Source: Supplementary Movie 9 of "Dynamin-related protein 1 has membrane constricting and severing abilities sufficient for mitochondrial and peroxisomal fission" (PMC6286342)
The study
The authors ask what two dynamin-family GTPases, Drp1 and dynamin 2, each contribute to the division of mitochondria and peroxisomes, using knockout cells and purified proteins on artificial membrane tubes.

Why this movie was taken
It belongs to the cell-free part, on how Drp1 acts on membrane. No cells are filmed. A preformed lipid tube (cardiolipin and DOPC with 1% of the red fluorescent lipid p-Texas Red DHPE) carries purified human Drp1, an equal mix of untagged and C-terminally GFP-tagged protein. The protein was first assembled on the tube with GMP-PNP, a GTP analogue that cannot be hydrolysed; GTP was then flowed in. Top panel: Drp1-GFP (green). Bottom panel: membrane of the same tube (red). The tube is thinner than the resolution limit, so its brightness reflects the amount of membrane. Widefield fluorescence, 100x objective, 0.1 s between frames, 41 frames (about 4 s). The moment GTP arrives is not marked; no scale is given.

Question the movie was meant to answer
What, if anything, happens to the tube and to the Drp1 signal with GTP, and where is any change in one relative to the other?

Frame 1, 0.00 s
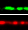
Drp1 has already assembled into scaffolds on this tube and is holding the membrane beneath them narrow. Drp1 is the dynamin-family GTPase that cells recruit from the cytosol to mitochondria and peroxisomes. On membrane it polymerises into helical collars, favoured here by cardiolipin, a mitochondrial lipid that it binds. In other work, GTP hydrolysis makes neighbouring turns pull on each other and tighten the collar, and also promotes its disassembly. GMP-PNP allows assembly but blocks hydrolysis, so the scaffolds start out loaded and stalled. Adding GTP asks whether hydrolysis by Drp1 alone only squeezes the tube, makes Drp1 fall off, or cuts the membrane, and if it cuts, whether it does so inside a scaffold or at its edge.

Drp1-GFP occupies three separate patches, one long, one short and one running out of view, with little protein between them. The membrane is the complement: lipid signal is low under each patch and high in the gaps and on the nearly bare stretch beside the long patch. Since brightness reports the amount of membrane, the coated segments are constricted and the uncoated ones wider, perhaps swollen by displaced lipid. Faint lipid signal persists beneath every scaffold, so the tube appears uncut so far.

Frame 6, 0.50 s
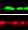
The scaffolds hold: over this half second Drp1 has neither visibly left the membrane nor cut it. All three patches keep their extents, though the bright Drp1-GFP signal looks clipped, so a small loss of subunits could go unnoticed. Faint lipid still runs beneath the long scaffold, and the swollen bare segments keep their size, so there is no sign of further squeezing that pushes lipid out into them.

What does change is the path of the long coated segment, which becomes slanted and slightly bowed. By 0.50 s the thin membrane beneath it follows the same curve, so protein and lipid are moving together as one coated tube. This segment is therefore probably not stuck down along its length. Thermal motion or the buffer flow could explain the bend. Twisting by hydrolysing Drp1, as described for dynamin in other work, is possible, but nothing here shows that GTP has arrived.

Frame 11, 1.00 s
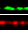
The Drp1 scaffolds are still intact and the tube is still continuous, so one second in there is no visible sign of further constriction, disassembly or scission. All three Drp1-GFP patches keep their ends and the gaps between them. The swollen bare segments neither grow nor shrink, so no measurable lipid is being squeezed out of the coated parts or flowing back into them.

The coated tube remains mobile. The arch in the membrane under the long scaffold persists until about 0.8 s, then partly flattens. A bend that relaxes rather than building up fits thermal motion or flow better than progressive twisting by hydrolysing Drp1, though it does not exclude twisting. The lipid along this segment is slightly uneven, with a brighter stretch toward the short patch, but that was already present at 0.50 s and is not evidence of a local pinch. Quiet membrane does not mean that GTP is absent. In a companion recording of the same experiment, GTP deepened the constriction over about ten seconds and the tube then stayed whole for most of a minute, so this clip could begin before GTP arrives or after that tightening is over.

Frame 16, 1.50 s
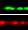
Drp1 still holds the tube constricted and uncut, with no visible response to GTP by 1.5 s. All three scaffolds keep their extents and the swollen bare segments keep their size, so the coats are neither shedding enough protein to let the membrane widen nor squeezing measurably more lipid out. Thin membrane still connects the bulges under both the long and the short scaffold. It looks slightly fainter under the short one, but the difference is too small to call further constriction.

The short scaffold's outline shifts from one tenth of a second to the next, and weak Drp1-GFP signal in the gap beside the long scaffold comes and goes. Reversible changes like these fit a thermally jiggling tube and noise better than subunits leaving or joining. The long segment keeps only a shallow slant, so no twist is building up. A quiet tube is what GMP-PNP-locked Drp1 should show, but a lag in hydrolysis, or a coat that GTP had already tightened before the recording began, would look the same.

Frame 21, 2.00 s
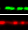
The tube remains constricted and uncut at 2.00 s, but the long Drp1 scaffold is no longer quite unchanged. Its edge facing the large bare segment is thinning: Drp1-GFP there is about a quarter weaker over the last half second than over the one before, while the scaffold's opposite edge has not weakened. Drp1 is probably leaving this edge, or the edge is drawing back. A slight shift of the coat adds to the effect, and bleaching alone should have dimmed both edges.

The lipid under the long scaffold is also about 5% fainter than in the previous half second, while the bulges are not. A slow squeeze could do this, though a change so small could also come from slight tube movement. Membrane under the short scaffold shows no such loss, so its dimness at 1.50 s was not the start of a progressive squeeze. Along the long scaffold the lipid remains a little richer toward the short patch, a standing unevenness of the coated tube. The short and running-out scaffolds otherwise hold, and thin membrane runs unbroken beneath them. Whether the coat is still bound to GMP-PNP or already hydrolysing GTP cannot be read from this.

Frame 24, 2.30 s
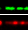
The tube has broken, with Drp1 the only fission protein present, and the break lies at the edge of the long scaffold, where coated membrane meets the swollen bare segment. This is the edge that had been losing Drp1-GFP. At 2.20 s the membrane is still joined there, but the end of the bare segment is already about a tenth dimmer: either the junction narrows just before it gives way, or the break falls within that exposure. By 2.30 s the bare segment has recoiled with a rounded end, leaving a lipid-free gap almost half as long as the scaffold, probably because membrane tension pulled the freed end back within about 0.1 s.

The faint lipid under the scaffold now ends about where the Drp1-GFP begins, with no bright stub beyond it. This places the cut at the coat's edge or just inside it, within the resolution. Drp1-GFP at that edge is less than half its starting level, but the rest of the scaffold and most of its lipid remain, so the tube broke with at most a local loss of coat. Strain from hydrolysing Drp1 is the likely cause, but light-induced rupture cannot be excluded from one event. The other scaffolds and bulges are unchanged.

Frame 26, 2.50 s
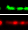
The cut end of the long scaffold is now free to swing, which supports true scission: a thread of membrane too thin to see would probably have restrained it. At 2.40 s the coated segment still lies along the tube's old line. By 2.50 s its tip has flicked sideways, while the other end stays anchored at the neighbouring bulge. The faint lipid tilts the same way, though less clearly, so the coat probably still encloses membrane rather than peeling off it.

Drp1-GFP stays bright along the bent segment, and its shorter apparent length fits tilting or bending without needing subunit loss. Thermal motion or flow could move a free end this way, so the swing is not evidence of a hydrolysis-driven twist. The recoiled bare segment does not retract further, so its tension was probably released at the break. Weak Drp1-GFP also lies on that side, so a few subunits may flank the cut on both sides. The other scaffolds hold.

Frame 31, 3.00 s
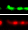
The cut segment stays coated, and its membrane is clearly still inside the coat. From 2.60 s the faint lipid bends along the same line as Drp1-GFP, settling the doubt at 2.50 s about whether the protein was peeling away. The lipid neither drains into the neighbouring bulge, which keeps its size, nor widens under the coat. Drp1 therefore still holds the severed tube narrow, and cutting it did not require the scaffold to come apart. The coat may not be complete, though: Drp1-GFP on this segment is about a tenth lower than just after the cut, while the short scaffold barely changes. Some subunits may be leaving, or the raised tip may be lifting out of focus.

The free part keeps pointing the same way and becomes slightly steeper by 3.00 s, instead of swinging back and forth. Steady flow, contact with the surface or a stiff coat with a fixed bend could explain this. A weak Drp1-GFP spur now lies along the tube's old line, with no clear lipid beneath it. It may be a few subunits left on the surface or on membrane too thin to see, but it flickers. The gap stays open and the other scaffolds are unchanged.

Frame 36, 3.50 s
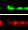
The severed tube has settled into a stable state: 1.2 s after the cut was first seen, Drp1 still coats the broken segment and holds its membrane narrow. The faint lipid follows the bent Drp1-GFP to the tip, and the bulge at its base neither grows nor shrinks, so the coat is not visibly releasing membrane. The gap stays open, with no sign of rejoining.

The free tip remains raised beyond the same bend, with only slight shifts. A freely fluctuating end should wander more, so surface contact or a bend fixed in a stiff coat now seems likelier than thermal motion alone, although steady flow remains possible. The weak Drp1-GFP spur comes and goes and is fainter at 3.50 s, weakening the case for a lasting membrane thread.

The other junctions remain uncut. If GTP has reached them too, the presence of a Drp1 scaffold is not enough to guarantee prompt scission; local strain or chance probably matters.

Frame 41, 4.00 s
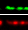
The cut end of the Drp1-coated tube begins to relax, still coated and still narrow. Its raised tip holds until about 3.80 s, then sinks over the last 0.2 s, and by 4.00 s the scaffold is straighter and reaches farther along the tube's old line. The bend was therefore not rigidly set in the coat or firmly pinned to the surface, as I favoured at 3.50 s; a flexible end moved by thermal motion or flow, or one slipping off a weak contact, fits better. The lipid tip follows outward but flattens less and looks fainter, perhaps from slight defocus. Drp1-GFP spreading into the former spur's place may be loose subunits or just the lowered tip.

The gap has not resealed and no other junction breaks. The short scaffold is still in place, but its Drp1-GFP is now about 15% below the start, and the lipid under it has crept up by about a fifth. It may be losing subunits and loosening, although bleaching and spill of light from the bulges on either side could contribute. This tube thus shows one scission with Drp1 and no dynamin 2, at the scaffold's edge and without visible wholesale disassembly. One event, with GTP arrival unmarked, cannot by itself prove that hydrolysis caused the cut.

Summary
Drp1 polymerises on membrane tubes as collars that hold the membrane narrow. GMP-PNP lets the collars assemble but blocks the hydrolysis thought to drive further constriction. From 0.00 s, three Drp1-GFP scaffolds lie over faint, constricted membrane, with wider, lipid-rich membrane between them and beside the long scaffold. To about 1.3 s the tube only bends slightly. From then to 2.20 s the long scaffold's edge facing the large bare segment loses Drp1-GFP, and lipid beneath that scaffold falls by nearly a tenth from its starting level, while the bulges do not shrink.

By 2.30 s the tube has broken at that edge. The bare membrane recoils, probably under tension, while the scaffold keeps most of its length and its lipid. Its freed end swings sideways by 2.50 s, stays bent to about 3.80 s, and partly straightens by 4.00 s. Throughout, Drp1 keeps the severed membrane narrow, the gap does not reseal, and the other visible junctions stay intact. Drp1 can therefore be present at scission without dynamin 2 and remain largely assembled afterwards.

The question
The tube is cut, and most Drp1 stays on. The frames at 2.20 and 2.30 s bracket the break, and those at 2.50 and 3.00 s confirm it: the coated end swings free with its lipid inside. The cut lies at the scaffold's edge or just inside it; resolution does not separate these. By the end the long scaffold's Drp1-GFP is down by about a quarter, and that of the short one by about 15%; clipping, bleaching and defocus prevent reading this as a count of lost subunits.

The edge is not the only possible site: in a companion recording of the same assay the tube breaks beneath a scaffold, which splits in two. Nor does this movie establish the cause. GTP arrival is unmarked, and there is no no-GTP or light-exposure control. In another companion recording GTP visibly deepens the constriction over about ten seconds and the tube breaks most of a minute later, so the quiet first two seconds here need not precede GTP. Independent work found that wild-type Drp1 alone constricted suspended nanotubes without cutting them effectively, whereas Drp1 with a non-native C-terminal extension did cut (PMC10761769). Half of the Drp1 here carries a C-terminal GFP, so the tag could matter.

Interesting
First, only one visible junction breaks, the one facing the largest bare segment. Tension or the steep change in tube width there may favour scission. A model of dynamin puts the cut near the edge of long coats and at the centre of short ones (PMC11189461), but the companion tube broke under a long Drp1 scaffold, so length is not the whole story. Confidence is low, from one event. Mapping many cuts against bulge size, scaffold length and tension would test it.

Second, the bare side recoils while the coated side keeps its narrow membrane for the remaining 1.7 s. The coat may shield its membrane from tension and stop it draining or widening. GFP-tagged Drp1 disassembles poorly with GTP in other work (PMC7479153), so the tag may help the coat persist. I am confident of the asymmetry, less of the cause, since surface attachment could contribute. Longer recordings with unclipped signal and less tagged protein, and cuts by laser under GMP-PNP alone, would help.

Third, the edge that breaks is the one that had been losing Drp1-GFP for most of the preceding second, while the opposite edge did not. Local loss of coat may expose a highly curved, strained neck. This is speculative: the change is close to the resolution limit and a slight shift of the scaffold contributes. Unclipped recordings of many edges, with and without GTP, would show whether edge thinning predicts the site of the cut.

